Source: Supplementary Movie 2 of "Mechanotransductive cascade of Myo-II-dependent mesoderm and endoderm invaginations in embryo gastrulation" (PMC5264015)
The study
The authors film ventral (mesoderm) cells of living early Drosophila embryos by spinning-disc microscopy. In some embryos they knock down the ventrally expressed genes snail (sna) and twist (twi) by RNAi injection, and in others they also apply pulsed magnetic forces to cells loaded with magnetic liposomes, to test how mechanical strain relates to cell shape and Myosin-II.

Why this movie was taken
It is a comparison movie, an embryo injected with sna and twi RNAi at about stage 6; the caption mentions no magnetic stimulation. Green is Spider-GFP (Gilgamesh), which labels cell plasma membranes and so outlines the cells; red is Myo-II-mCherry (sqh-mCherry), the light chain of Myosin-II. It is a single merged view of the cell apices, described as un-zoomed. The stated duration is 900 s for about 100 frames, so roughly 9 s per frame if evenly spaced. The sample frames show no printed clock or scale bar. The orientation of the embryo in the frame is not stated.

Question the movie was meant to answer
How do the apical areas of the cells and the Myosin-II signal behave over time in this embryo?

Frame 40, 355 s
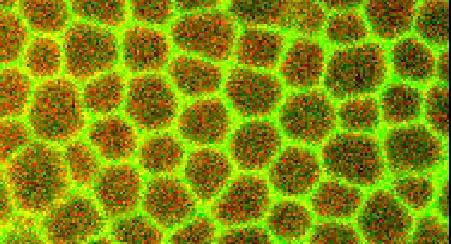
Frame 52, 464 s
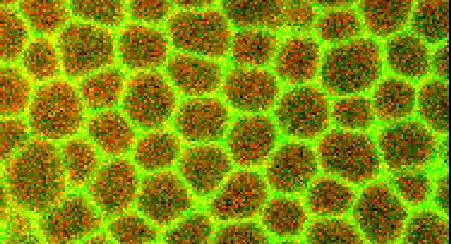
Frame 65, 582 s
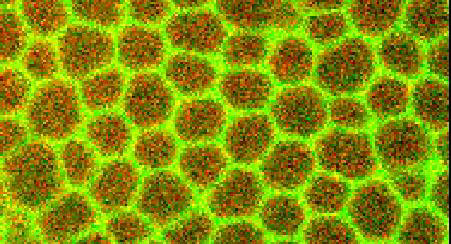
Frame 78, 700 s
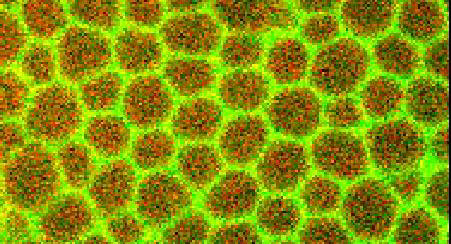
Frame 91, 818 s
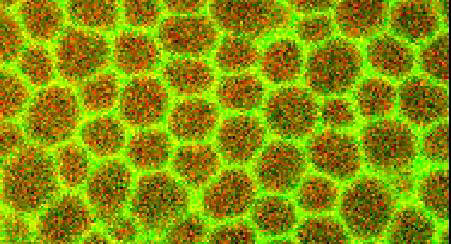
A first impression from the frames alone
Disappearing cells lose the border with a large neighbour first, while other borders stay visible. Frames: in the lower-right cell the border with the large cell above turns into diffuse membrane signal from about 464-636 s, while the border with the cell below is still a clear line at about 700 s. The small cell at the top margin likewise loses its border with the adjacent large cell while its other side is still outlined. A uniform focal drop should blur all sides together. Inference: the shared wall may become slanted, with the large cell leaning over the small one, so the section cuts the membrane obliquely. That would make the large neighbour an active or passive overrunner. Only two cases are seen, one at the edge of the field.

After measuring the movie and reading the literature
Fading cells lose one wall first
In one fly embryo, three of four cells that fade from view lose a wall on one side before the others, probably because that wall slopes through the imaging plane, and a count shows that it is not generally the wall facing the largest neighbour.

What is missing comes first. No z-stack is supplied, so wall tilt cannot be tested, and there is no replicate: this is one embryo. The test of neighbour size could be run and came out against the idea.

The observation itself is real. Four cell profiles fade in this sna twi RNAi movie. In the two that the first reader named, one wall goes first. The lower-right cell shrinks from 1999 to 330 px2; its wall with the cell above broadens from 11.5 to 25.5 px and contrast falls from 109 to 44 by frame 73, while the wall below still reads 104 (images). The top cell loses its left wall (94 to 33) by frame 28, earlier than stated, with other walls at 106-112 (images). A third, at the bottom margin, fades from its upper side late in the movie. The fourth was blurred from the start. By a strict criterion 3 of 31 tracked cells have one lost wall, and each of these walls borders a fading cell. Looser thresholds give 7 and 10 of 31 and include cells that do not fade. Field-wide border width is constant, so global focus drift is not the sole cause.

The cause is inferred. In one of two pairs measured, summed wall signal holds while its peak falls, as a sloping wall would give, and the small cell's interior then fills with signal. In the other pair the sum falls, and with another baseline it falls in the first as well. Local focus or an uneven surface remains a serious rival, because all four fading profiles lie near the field margin and blurred walls also occur next to growing cells.

The large-neighbour idea is not supported. The weakest wall faces the largest neighbour in 2 of 10 shrinking cells, with 2.0 expected by chance. Width does not follow area ratio; contrast does, weakly to moderately, but this is confounded with position and cell size.

In Movie 5, 0 of 88 inner cells vanished, so it cannot test the order. Four other movies were only viewed.

The source paper, in the passages and figures opened (Figs 1-4, Supplementary Fig. 6, supplement text), reports flat mean area for sna twi RNAi and nothing on fading cells. Slanted walls and neighbour change with depth are known in fly embryos (PMC6063940). What remains new is the order of wall fading in three cells of one embryo, most likely an ordinary sectioning effect.

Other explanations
1. LOCAL FOCUS OR UNEVEN SURFACE near the margin, without real cell shape change, about 25%. For: all four fading profiles (4 of 4) lie near the field margin or a corner; blurred wall 38/50 is next to a growing cell (24 px, contrast 73); wall 41/47 was diffuse early (21.5 px) and then sharpened; cell 7's walls with 12 and 17, which do not vanish, weaken late. Against: other walls of the same cells (47, 9) stay near normal width while one is lost; median width constant.

2. PARTITION LOSS OR FUSION, about 10%, for 7/9. For: wall fades largely in place, the joint outline ends as one dark compartment, integral drops. Against: cell 9 stays brighter than 7 for hundreds of seconds; combined visible area falls from 3668 to about 2730 px2 (margin-cut). Not seen in 47 or 54, which fill with signal.

3. ACTIVE INGRESSION with one-sided junction loss, about 10%. For: sustained loss of area; red signal in 9 and 47 is raised at times (mostly 1-3 s.d.). Against: non-vanishing 29 and 12 show similar excess; crosstalk uncontrolled; no medial foci seen.

4. NOISE, GLOBAL DEFOCUS, BLEACHING, SPLICES: excluded as sole cause.

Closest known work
Nearest opened: PMC6063940 (scutoids; passages). Same: cells change neighbours along depth in gastrulation-stage Drosophila embryos (15% of cells in flat regions, 50% in folds), so planar sections can meet slanted walls and tapering cells. Differs: fixed embryos at 6-8 h; no live, one-sided wall fading; no sna twi knockdown.

PMC10171865 (mouse epiblast ingression; passages). Same: cells leaving an epithelium lose junctions asynchronously; it cites Simoes et al. 2017 for Drosophila neuroblasts losing mainly antero-posterior junctions (not found in a check, not opened). Differs: junctions shorten with actomyosin; here a wall widens and fades.

Abstracts only: PMC8612734 and PMC6089598 (wedging; tilting in the first), PMC11112164 (scutoid dynamics in sea star).

Left as new: only the live order of wall fading in 3 cells of one sna twi RNAi embryo.

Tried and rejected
Global defocus (median width constant) and splices as sole cause. Largest neighbour as the rule (2 of 10 shrinking cells, chance 2.0; no width correlation). One-wall loss as specific to fading cells: holds only at the strict threshold (3 walls in 31 cells, each bordering a fading cell), not at looser ones (7 and 10 of 31). Conserved wall signal as proof of tilt: fails for 7/9 and depends on baseline for 38/47. Myosin-driven shrinkage: red excess shared by non-vanishing cells. Kymographs did not settle sweeping versus dissolving.

